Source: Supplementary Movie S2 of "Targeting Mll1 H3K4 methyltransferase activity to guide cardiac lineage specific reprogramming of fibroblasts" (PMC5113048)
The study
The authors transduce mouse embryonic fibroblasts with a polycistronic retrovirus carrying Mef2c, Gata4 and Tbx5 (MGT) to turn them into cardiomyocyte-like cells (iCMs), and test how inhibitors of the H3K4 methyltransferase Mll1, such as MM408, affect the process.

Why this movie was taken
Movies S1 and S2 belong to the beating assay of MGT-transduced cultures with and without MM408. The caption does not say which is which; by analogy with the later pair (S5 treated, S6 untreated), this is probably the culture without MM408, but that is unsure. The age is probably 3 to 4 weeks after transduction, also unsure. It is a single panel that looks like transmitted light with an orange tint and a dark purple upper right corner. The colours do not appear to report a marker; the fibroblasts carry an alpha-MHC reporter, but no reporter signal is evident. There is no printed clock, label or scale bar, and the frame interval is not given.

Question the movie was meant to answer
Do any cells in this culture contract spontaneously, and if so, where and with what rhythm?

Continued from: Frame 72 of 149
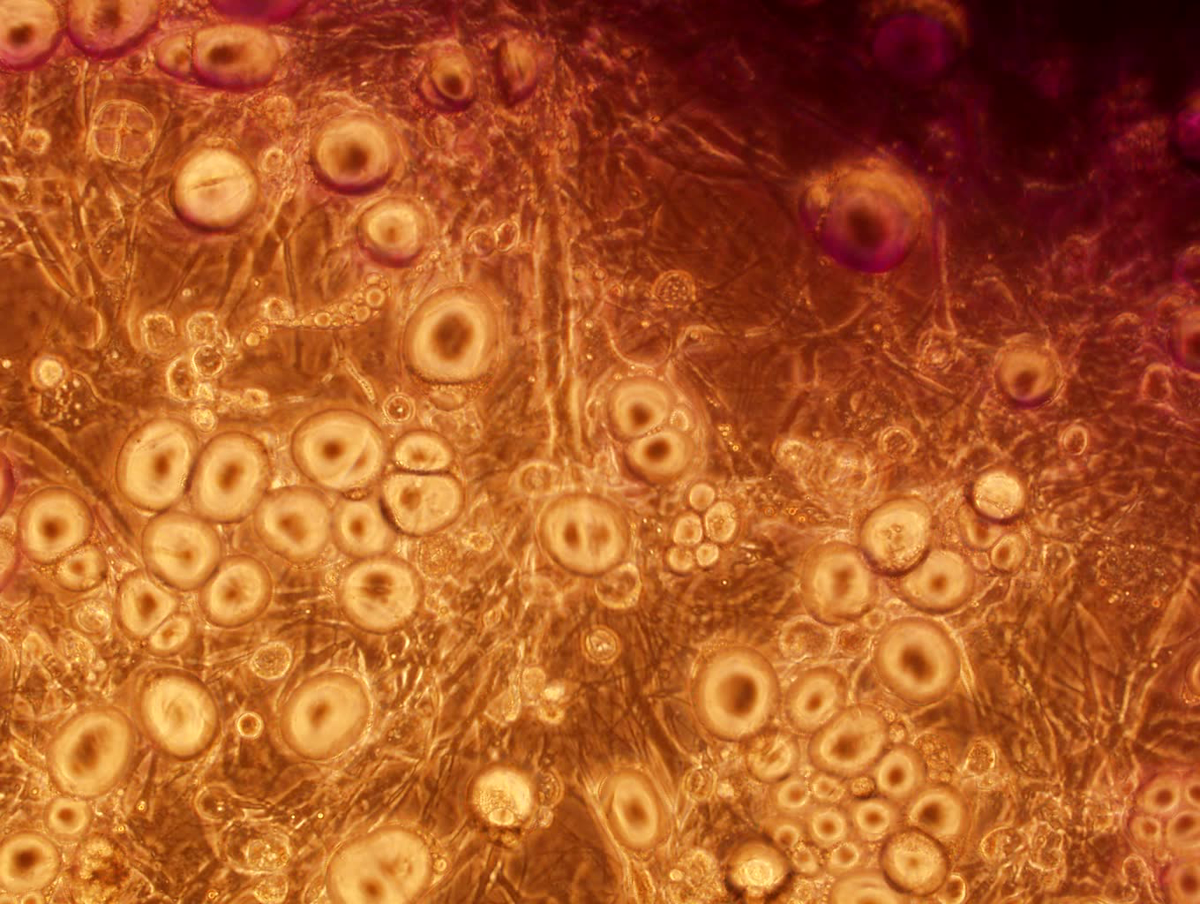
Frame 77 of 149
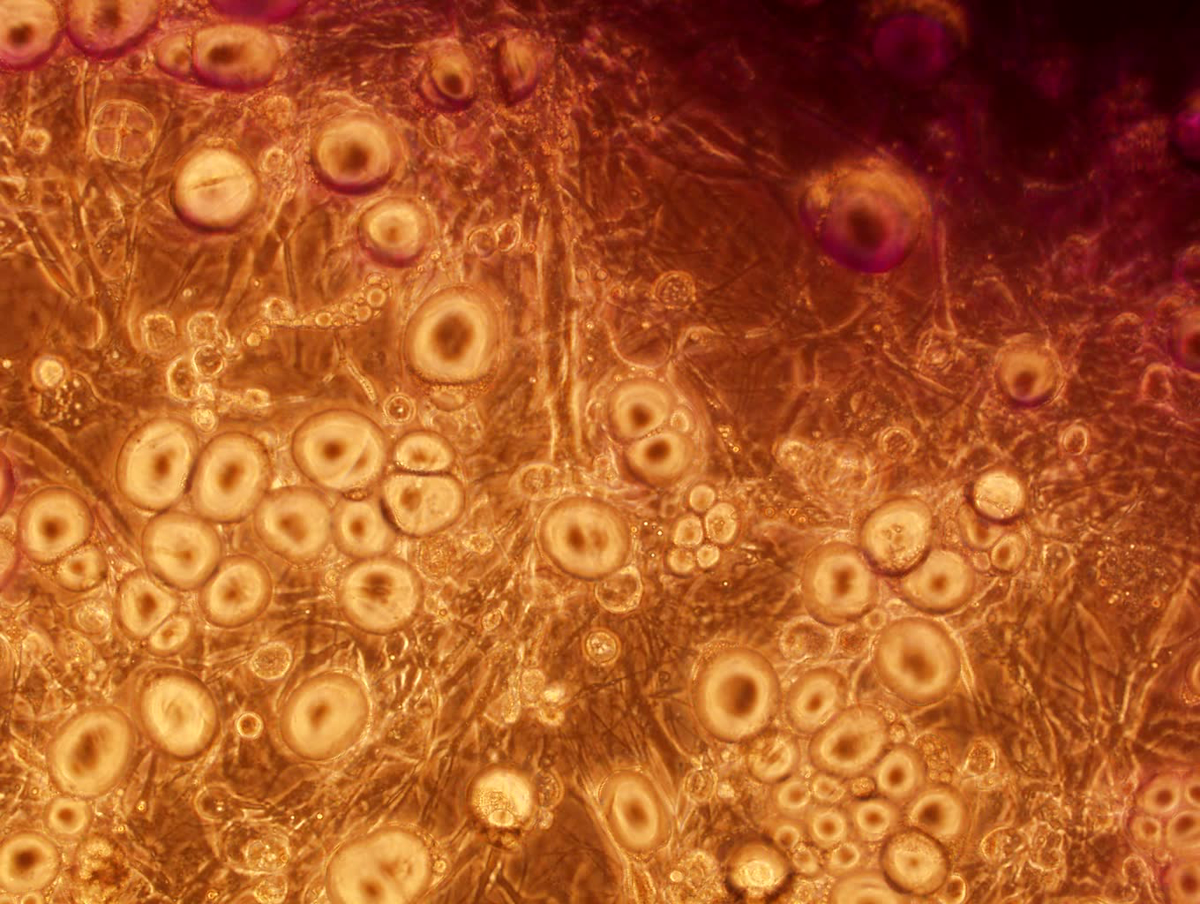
The iCM-like cells along the strand bundle relax after the stroke at 72, contract again at 75 and then rest. By 73 the droplet with two dark centres has moved back away from the strands, with its left centre dominant. At 75 it is pulled once more, by about 2% of its width, with the two centres partly evened out, and it has recoiled by 76. The small round cell below it, the strands and the paired droplets follow the same course.

The stroke at 75 keeps the three-frame spacing but is smaller than those at 69 and 72. The recorded strokes thus rise from 60 to 69 and fall again by 75, as expected if a brief twitch on a nearly steady cycle drifts through the exposure and out again; weakening of the beat itself is the alternative.

Around the bright granular droplets on the far side of the culture, fibres and cells move only faintly and in step with the bundle, so no second rhythm is evident.

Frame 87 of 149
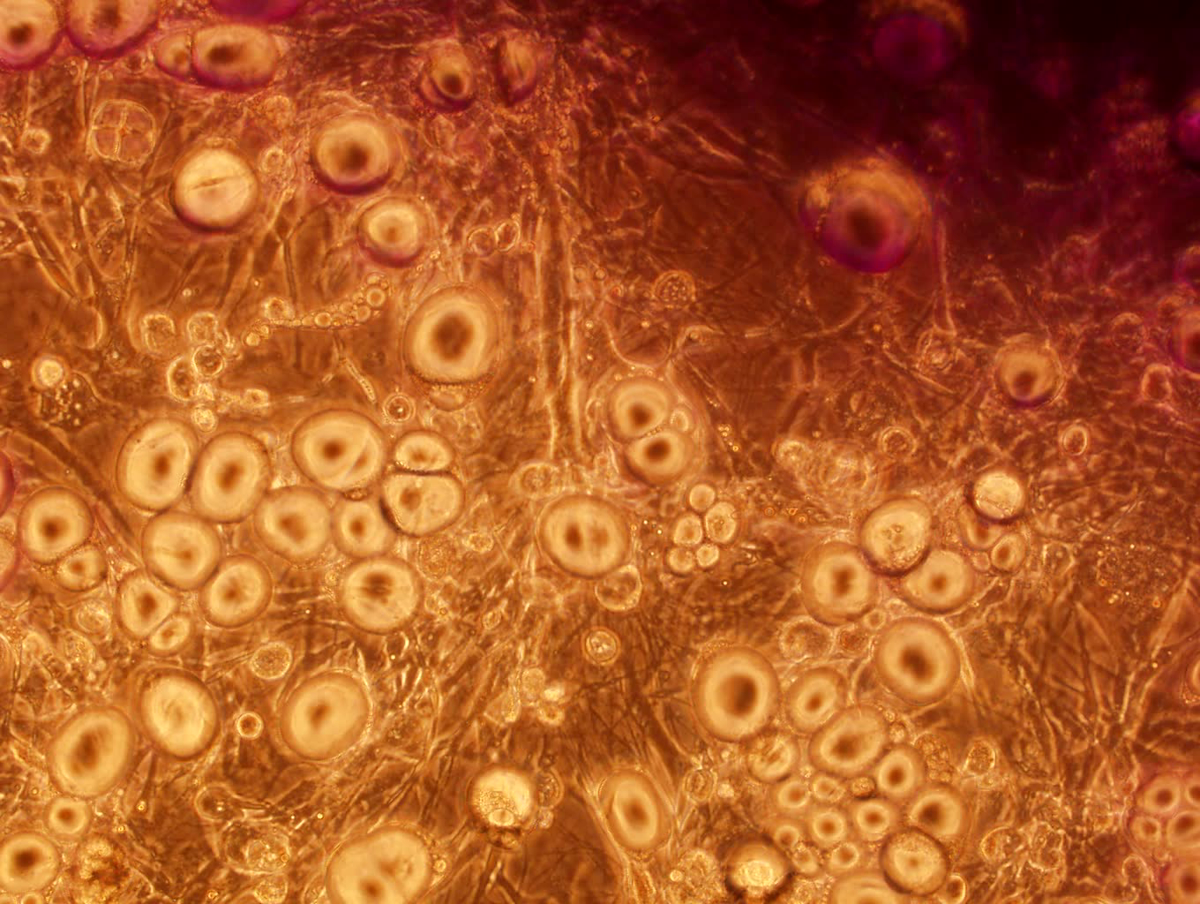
The iCM-like cells along the strand bundle keep beating on the three-frame cycle, with small strokes at 78, 81 and 84 and a larger one at 87. The droplet with two dark centres moves toward the strands by less than 1% of its width at the first three and about 1.5% at 87; the strands and paired droplets move with it, and all are at rest in the frames between.

The strokes shrink after 75, level off and grow again at 87, yet the spacing does not change. A change in excitability severe enough to cut the beat to a fifth of its size would probably disturb the rhythm as well, so small shifts in when the exposure meets each twitch remain the better explanation.

Around the granular bright droplet on the other side of the culture, the touching droplets keep their contacts and the fibres their angles, so there is still no sign of a second contractile site.

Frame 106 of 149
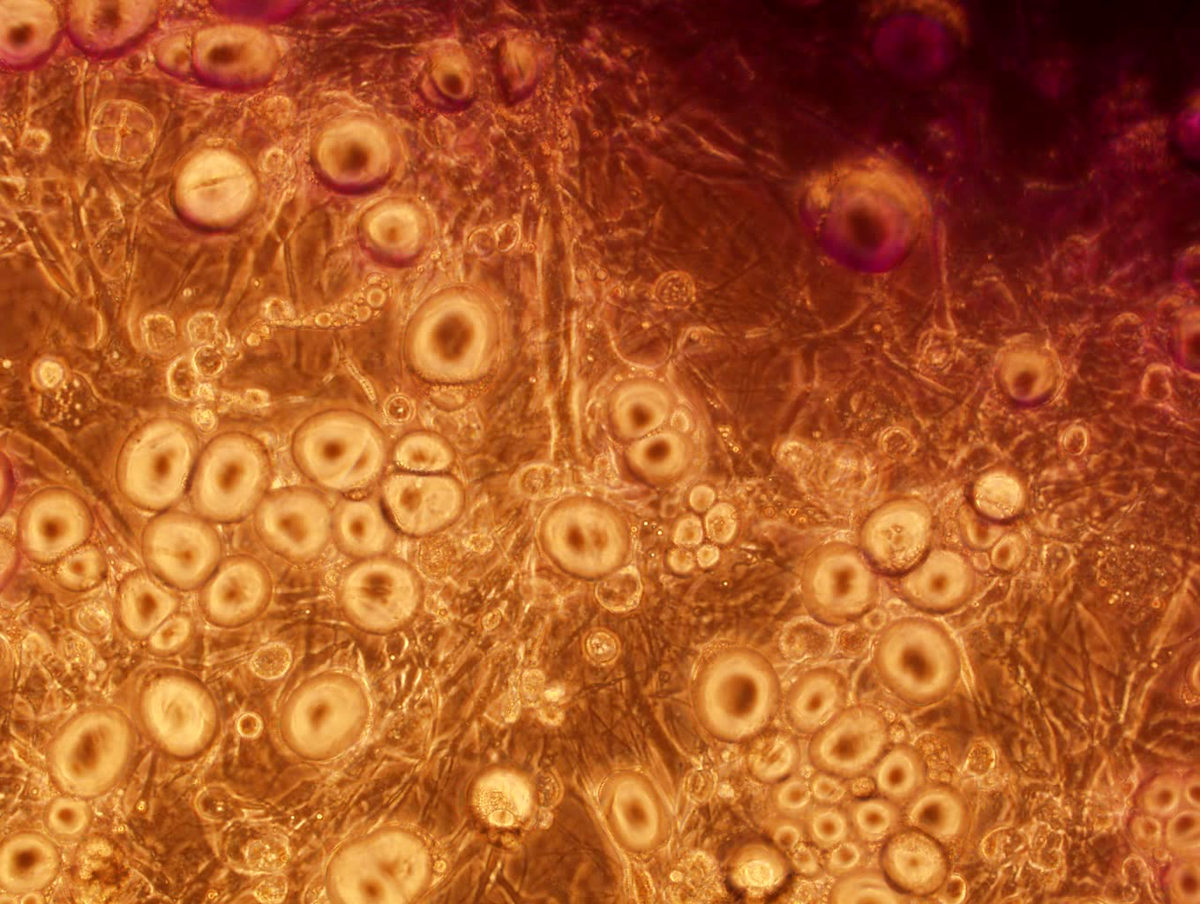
The iCM-like cells along the strand bundle beat throughout this interval. The strokes at 90 and 93 are among the strongest so far, with the droplet with two dark centres drawn toward the strands by more than 4% of its width; those at 96 and 99 are about 2.5% and 1%, and the site returns to rest in the frames between. No stroke is recorded at 102, and only traces appear at 103 and 106.

At 96 and 99 the upper end of the bundle has already moved well while the lower end lags, unlike earlier strokes of equal size. The exposures therefore seem to catch the rising phase of the twitch, and the next trace comes four frames after 99, as after 41. Both features fit beats arriving a little late, so that the exposure falls first on the rise and then just before the contraction. Different phases of one twitch explain these sizes better than weaker beats do.

On the far side the droplet clusters keep their spacing and move only faintly in step with the bundle.

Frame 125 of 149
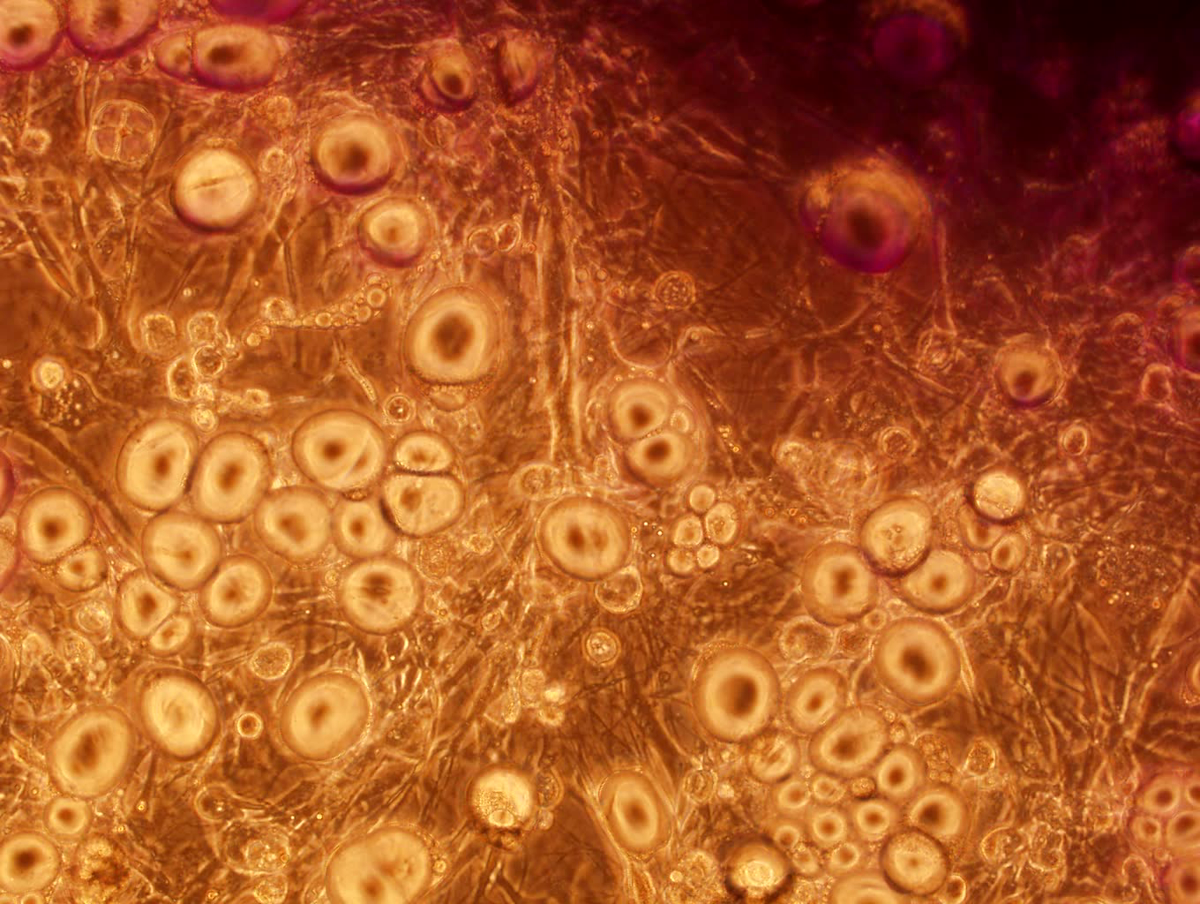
The iCM-like cells along the strand bundle go from barely detectable movement to strong contraction. Traces at 109 and 112 keep the three-frame spacing, and at 115 almost nothing can be measured. A small stroke follows at 117, and at 120 and 123 the droplet with two dark centres is drawn toward the strands by about 4.5% and 3% of its width, recoiling within a frame each time.

The stroke at 117 comes two frames after the trace at 115, a step opposite to the earlier four-frame ones. At 117 the upper end of the bundle leads, as in the rising phase seen at 96 and 99. The beat has therefore probably come slightly early, so that the frame before the old position now catches its start. Small shifts in both directions point to a beat with an average interval near three frames and natural jitter. A real pause near 115 cannot be strictly excluded.

The same resting position at 106 and 125 suggests no lasting contracture or visible remodelling of the mat.

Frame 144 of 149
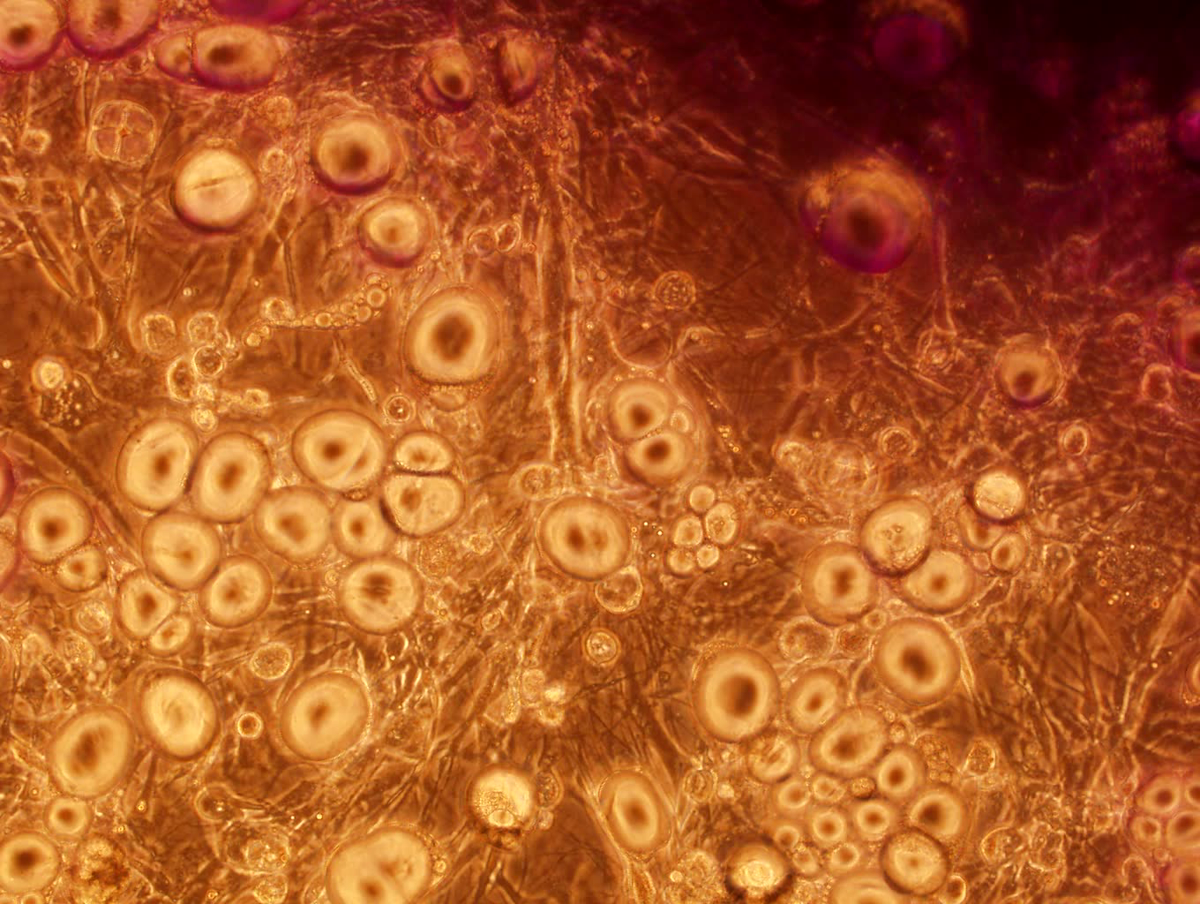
The iCM-like cells along the strand bundle contract repeatedly here. Strokes shrink over 126, 129 and 132, a small one appears at 134, two frames after the last, and then 137, 140 and 143 bring three strong strokes of nearly equal size, each drawing the droplet with two dark centres toward the strands by more than 4% of its width. At 144 it has recoiled to its left-dominant state.

The sequence repeats the one around 115 to 120: a trace, a two-frame step, then full strokes. The beat has again probably come slightly early, and the exposures now meet the twitch near its peak. Three equal strokes in a row show that the beat is reproducible when it is sampled at a constant phase, so much of the earlier variation in size need not be variation in force.

The large, probably adipocyte-like cells away from the bundle keep flat contacts and spacing and move only faintly in step with it. Visible contraction therefore has one source, although weak beating elsewhere could be missed.

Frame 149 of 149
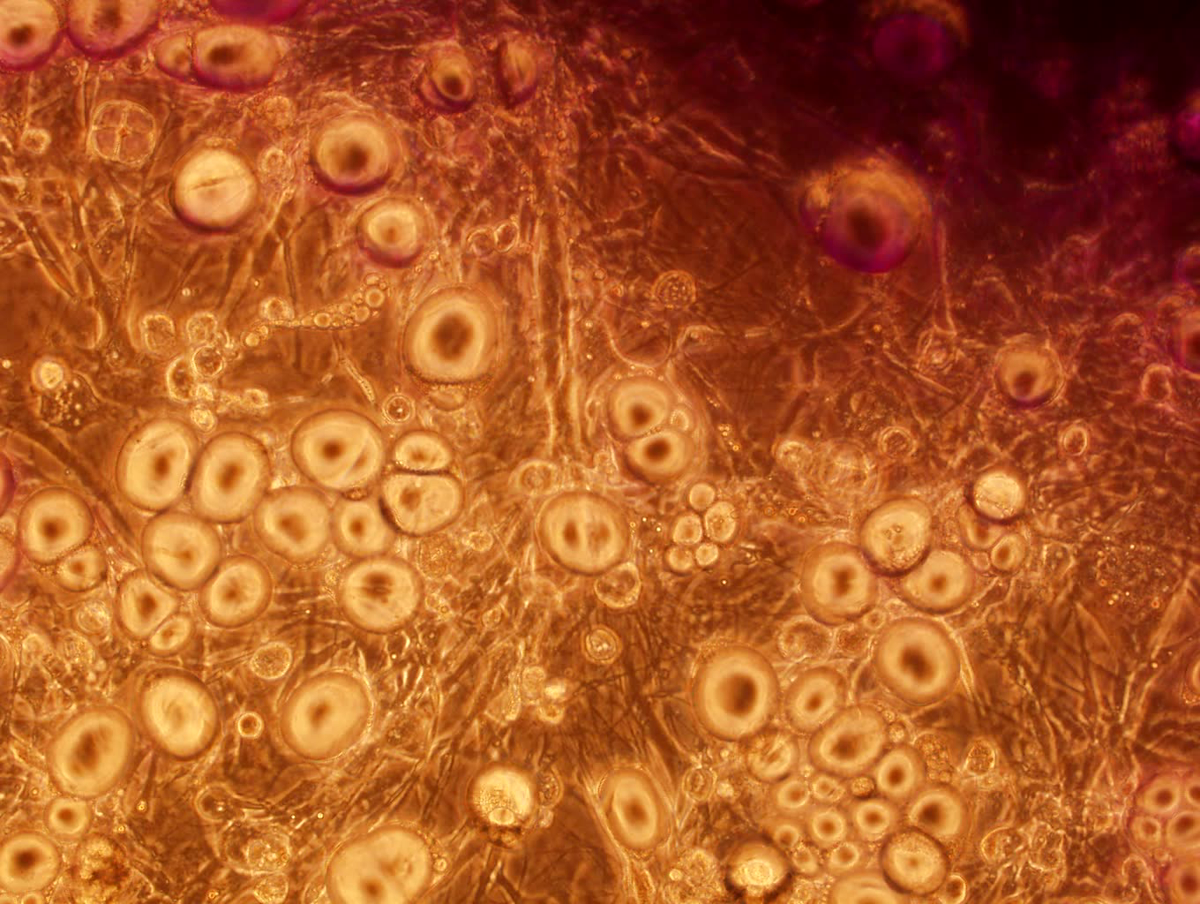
The iCM-like cells along the strand bundle are still contracting strongly as the movie ends, with strokes at 146 and 149 that continue the run from 137. At 146 the droplet with two dark centres is drawn toward the strands by more than 4% of its width, its centres even out and it blurs slightly, as if caught moving. It is back in its left-dominant state at 147, rests through 148, and is pulled again at 149, while the paired droplets and small cluster move a little under half as far.

Counting the traces, strokes have come about every three frames from the start of the movie, with a few intervals of four or two. This favours continuous, pacemaker-like firing with small jitter over bursts and silences, although a few of the faintest strokes are near the limit of detection.

This culture thus contains spontaneously contracting cells with one visible source. The rate in seconds, the calcium signal, the cells' identity and any effect of MM408 cannot be judged here.

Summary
MGT-transduced fibroblasts form a dense mat with many large, probably lipid-filled droplets. In a bundle of strands, iCM-like cells shorten again and again and tug the mat. The droplet with two dark centres below the bundle reports each stroke: it moves toward the strands, by up to about 5% of its width, and its centres even out; then it recoils and the left one dominates. Droplets at the bundle's other end move the opposite way, so the bundle shortens along its length. In cardiomyocytes this cycle would reflect calcium release, myosin-driven shortening, calcium removal and elastic recoil; only the movement is seen here.

Strokes come about every three frames from frame 2 to 149. They are strong at 35–38, 63–72, 90–93, 120–123 and 137–149, weaker between these, and barely measurable at 45 and 103–115. Recoil is nearly complete within one frame. The resting position is almost the same throughout, so no contracture is evident. Real times are unknown.

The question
Yes, cells contract spontaneously, throughout the movie. The source is the strand bundle; the force-generating cell cannot be identified. The force spreads through about half of the field: the paired droplets move about half as far as the two-centre droplet, and the far corner hardly moves. Everything moves at the same frames, so no second rhythm is seen, though weak beating elsewhere could be missed.

The rhythm is close to regular: 50 strokes, counting the faintest, give a mean interval of 3.0 frames, with two intervals of four frames and two of two. The size of the recorded stroke varies widely, probably because a twitch shorter than the frame interval is caught at different phases. In support, strokes at 41, 96, 99, 117 and 134 differ in spatial pattern from others of equal size, with the bundle's upper end leading, and all the irregular intervals fall where the recorded strokes are smallest. Beat-to-beat changes in force may add to this, and a faster beat with some twitches falling between frames cannot be excluded. No effect of MM408 can be judged.

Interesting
The many large refractile spheres suggest that some cells took an adipocyte-like fate, or that the starting embryonic fibroblasts included fat precursors. I am moderately confident they are lipid. In other work, mouse embryonic fibroblasts formed lipid droplets after adipogenic factors but not within five days without them (PMC7757854), so what drove it here is unclear. BODIPY with perilipin staining, in cultures with and without MGT and MM408, would test this and show whether Mll1 inhibition changes it.

The steady beat suggests that at least one cell has a stable pacemaker, which is notable because beating is rare: with a related four-factor mix, fewer than 5% of infected embryonic fibroblasts became beating cells (PMC4579788). The small jitter could come from membrane currents or from calcium-store refilling. I am confident of the recurrence, less so of constant force. High-speed calcium or voltage imaging with known frame times would separate these; blocking the pacemaker current or ryanodine receptors would then probe the mechanism.

The movement fades smoothly with distance, so most of the mat is probably pulled passively, and its cells may lack contractile machinery or electrical coupling. Confidence is low, because silent electrical spread would be invisible. Connexin 43 and alpha-actinin staining, dye transfer, and calcium imaging with local pacing would test this.

